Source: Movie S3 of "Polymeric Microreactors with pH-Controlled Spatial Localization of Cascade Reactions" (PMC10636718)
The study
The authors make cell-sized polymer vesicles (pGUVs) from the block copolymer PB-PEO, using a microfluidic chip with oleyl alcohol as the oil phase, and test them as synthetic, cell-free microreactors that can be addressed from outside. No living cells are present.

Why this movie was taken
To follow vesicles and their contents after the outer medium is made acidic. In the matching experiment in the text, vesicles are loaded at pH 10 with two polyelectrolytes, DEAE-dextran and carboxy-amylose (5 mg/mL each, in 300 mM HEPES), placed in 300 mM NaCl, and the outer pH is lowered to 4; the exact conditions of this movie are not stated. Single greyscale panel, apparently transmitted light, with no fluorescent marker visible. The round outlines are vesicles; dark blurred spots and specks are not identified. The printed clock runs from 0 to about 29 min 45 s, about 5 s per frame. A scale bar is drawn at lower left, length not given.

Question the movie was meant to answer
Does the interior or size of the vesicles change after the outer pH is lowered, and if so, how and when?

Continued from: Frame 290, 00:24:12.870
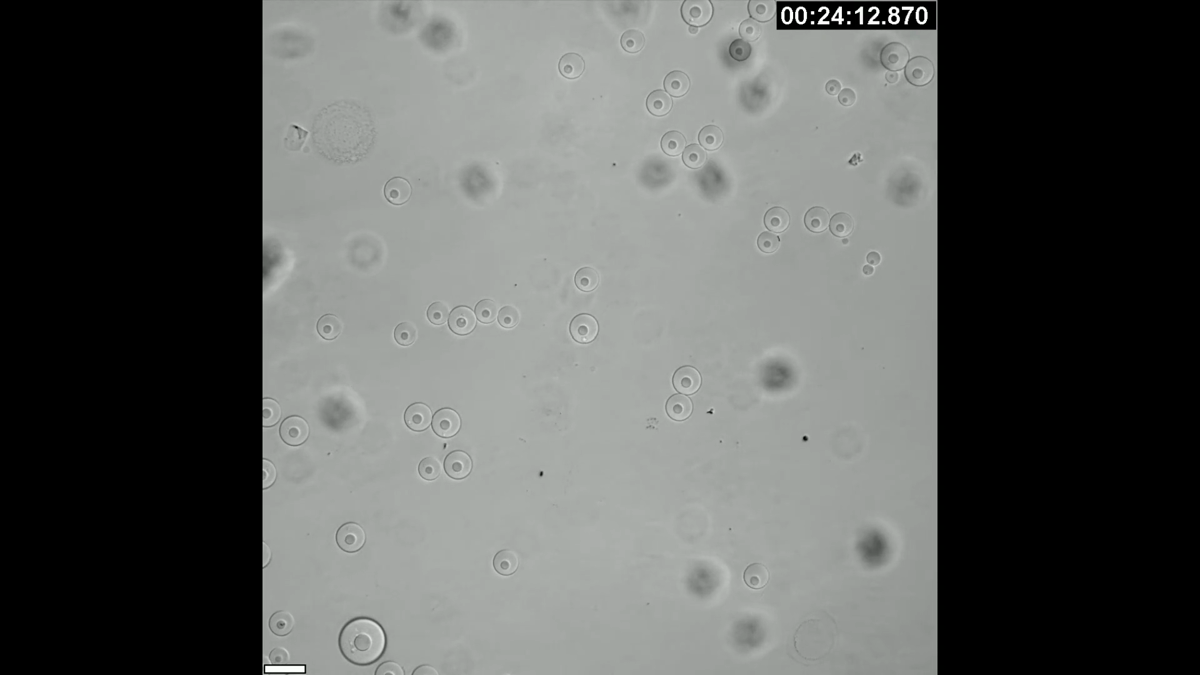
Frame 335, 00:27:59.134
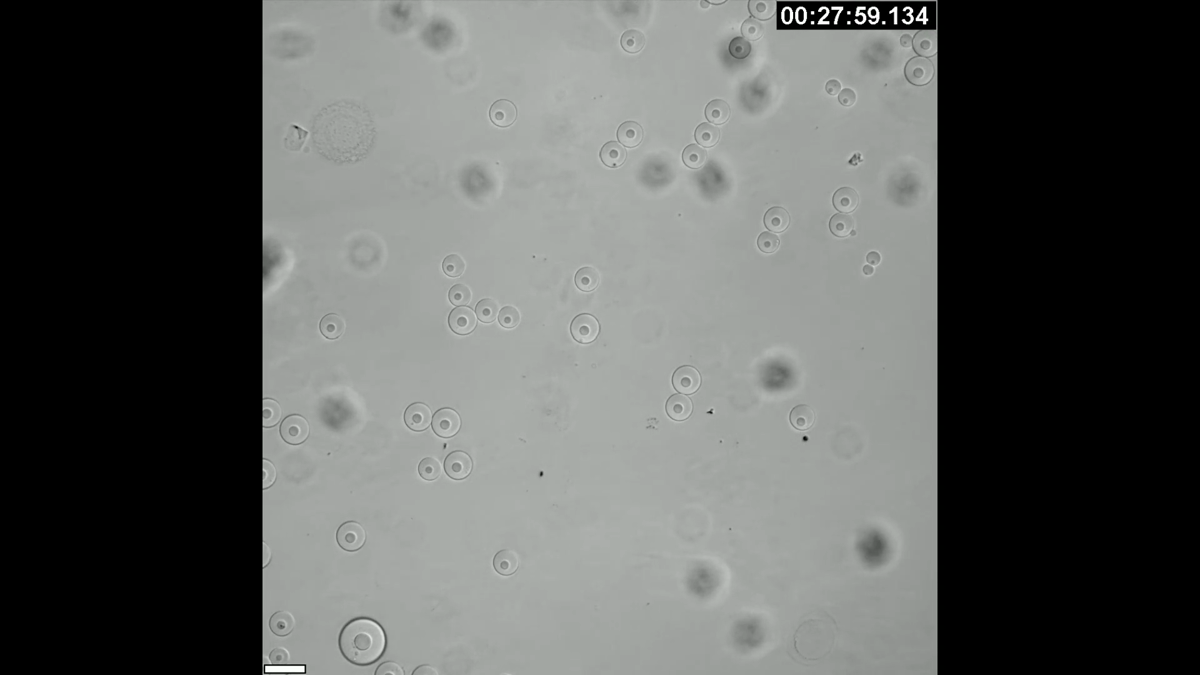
The lumens stay condensed: nearly every traceable vesicle keeps one large coacervate, with no dissolution or fresh graininess. Coarsening has almost stopped because little remains to merge; the largest vesicle still keeps tiny residues beside its main droplet. In the largest row vesicle, a small body overlying the main droplet lies beside it by 25:28, so overlap in projection was not fusion.

Shell contacts keep rearranging. In the upper trio, one vesicle moves from its lower neighbour to the other between about 25:28 and 27:13, and the three form a chain. The detached row vesicle follows an arc past its former partner, which pivots upward on the row, but does not visibly rejoin. Weak adhesion that lets shells roll or slide explains this.

One pair drifts opposite to nearby loose shells, so recirculating flow is likely. The dark spot now in that pair is stationary debris it has reached, not new condensate. Diameters hold and no burst is evident.

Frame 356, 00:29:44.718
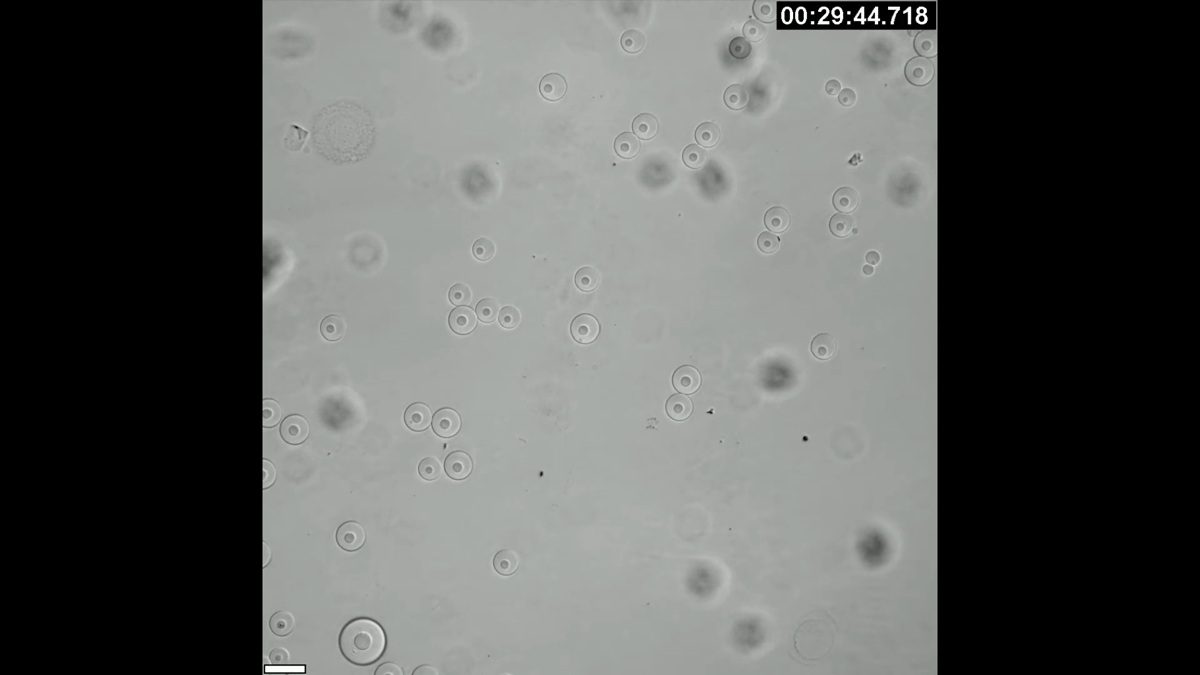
The vesicles end the movie condensed: nearly every traceable lumen still holds one large coacervate, with no dissolution or fresh clouding. The small residues beside the largest vesicle's main droplet are harder to see, so they may have merged or moved over or under it.

The upper chain loses its end member by about 28:29. That vesicle drifts off intact, its coacervate still inside, again showing reversible adhesion. The nearby pair first moves farther down, then reverses and travels with the other loose shells, still joined. It leaves the dark spot behind, confirming stationary debris. The reversal means a steady recirculating flow is too simple; local flow probably changes over time.

Overall, the interior changes within minutes, from even to grainy to a single droplet, while the shells end 7–10% narrower in diameter than they began, a loss of about 20–28% of their volume that came mostly in the first ten minutes. This fits acid entry with polymer retention, together with osmotic water loss, but pH was not measured. A few settled shells were lost, with no cause established.

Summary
Each vesicle is a passive microreactor: its PB-PEO membrane encloses a watery lumen, probably holding DEAE-dextran and carboxy-amylose. Water loss is the earliest change: tracked shells are about 1% narrower by 0:45 and 3–5% by 2:35, before most lumens change. If loaded as in the text, entering acid then protonates the dextran amines, and attraction to still-negative carboxylates separates the polymers into coacervates. Lumens stay visibly even until about 2:15, when a few turn grainy. Graininess spreads through most vesicles by about 6 min and reaches the largest at about 7:10. Fine grains become separate droplets, then usually one per vesicle by about 12–16 min; the largest vesicle nearly gets there by 20:26. Some merging steps finish within 5–10 s, favouring liquid fusion. In lipid vesicles, pH-triggered coacervates likewise start as small droplets and fuse to one over tens of minutes (PMC7187140). The coacervates persist to 29:44, suggesting that the polymers stay inside and remain within their binding pH window. Three neighbouring settled vesicles vanish by 6:37, probably by bursting. Several dark bodies outside the vesicles shrink away in the first eight minutes, starting at clock zero, so the medium had probably already been changed.

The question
The movie shows that both interior and size change. Even lumens at 0:00 and 0:45 become many droplets at 9:53, mostly one large droplet at 15:04, and the same state at 29:44. Diameters fall smoothly from the start: 5–7% by 6:07, 6–8.5% by 9:53, and 7–10% at the end, with little change after about 15 min. The spacing of fixed debris does not change, and the largest vesicle loses about twice as many pixels as the smaller ones, so focus is an unlikely cause. About 20–28% of the volume is lost, most simply because the outer medium is hypertonic; that concentrates the polymers by a quarter to two-fifths at the end, and by only about a tenth when the first grains appear. Acid entry fits best. PB-PEO vesicles made with oleyl alcohol keep 1–6% of it in the membrane and let protons through quickly (PMC13173656). In the companion movie listed as disassembly at high pH, the same field shows the droplets dissolving at about 5:30–7:00 and three settled vesicles widening by 12–13%, so both changes reverse. This movie itself has no pH readout, marked acid addition, unacidified control or chemical identification of the droplets. The true delay therefore remains unknown, and the cause is not proven by this movie alone.

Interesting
1. Vesicles start condensing minutes apart, even at similar sizes, although they all shrink at similar rates. Acid arrival, membrane permeability, residual oil or loading could differ. The spread is clear; its cause is not. pH dyes inside and outside, with labelled polymers, would separate these factors.

2. Close droplets can wait minutes, then merge within seconds. Draining the fluid between them, or closing a hidden gap, may limit coarsening. The delay in projection is clear; the mechanism is a guess. Fast three-dimensional imaging of labelled coacervates, with salt or viscosity varied, would test it.

3. Vesicles pivot around neighbours and detach intact, as when the row's left member leaves by about 23:37. Reversible contact is well supported; attraction is probable, but settling and flow could hold some shells together. Depletion by leaked or external polymer, or acid-altered PEO contacts, might provide it. Measuring contact lifetimes without flow, at different pH and after washing the outer solution, would test this.

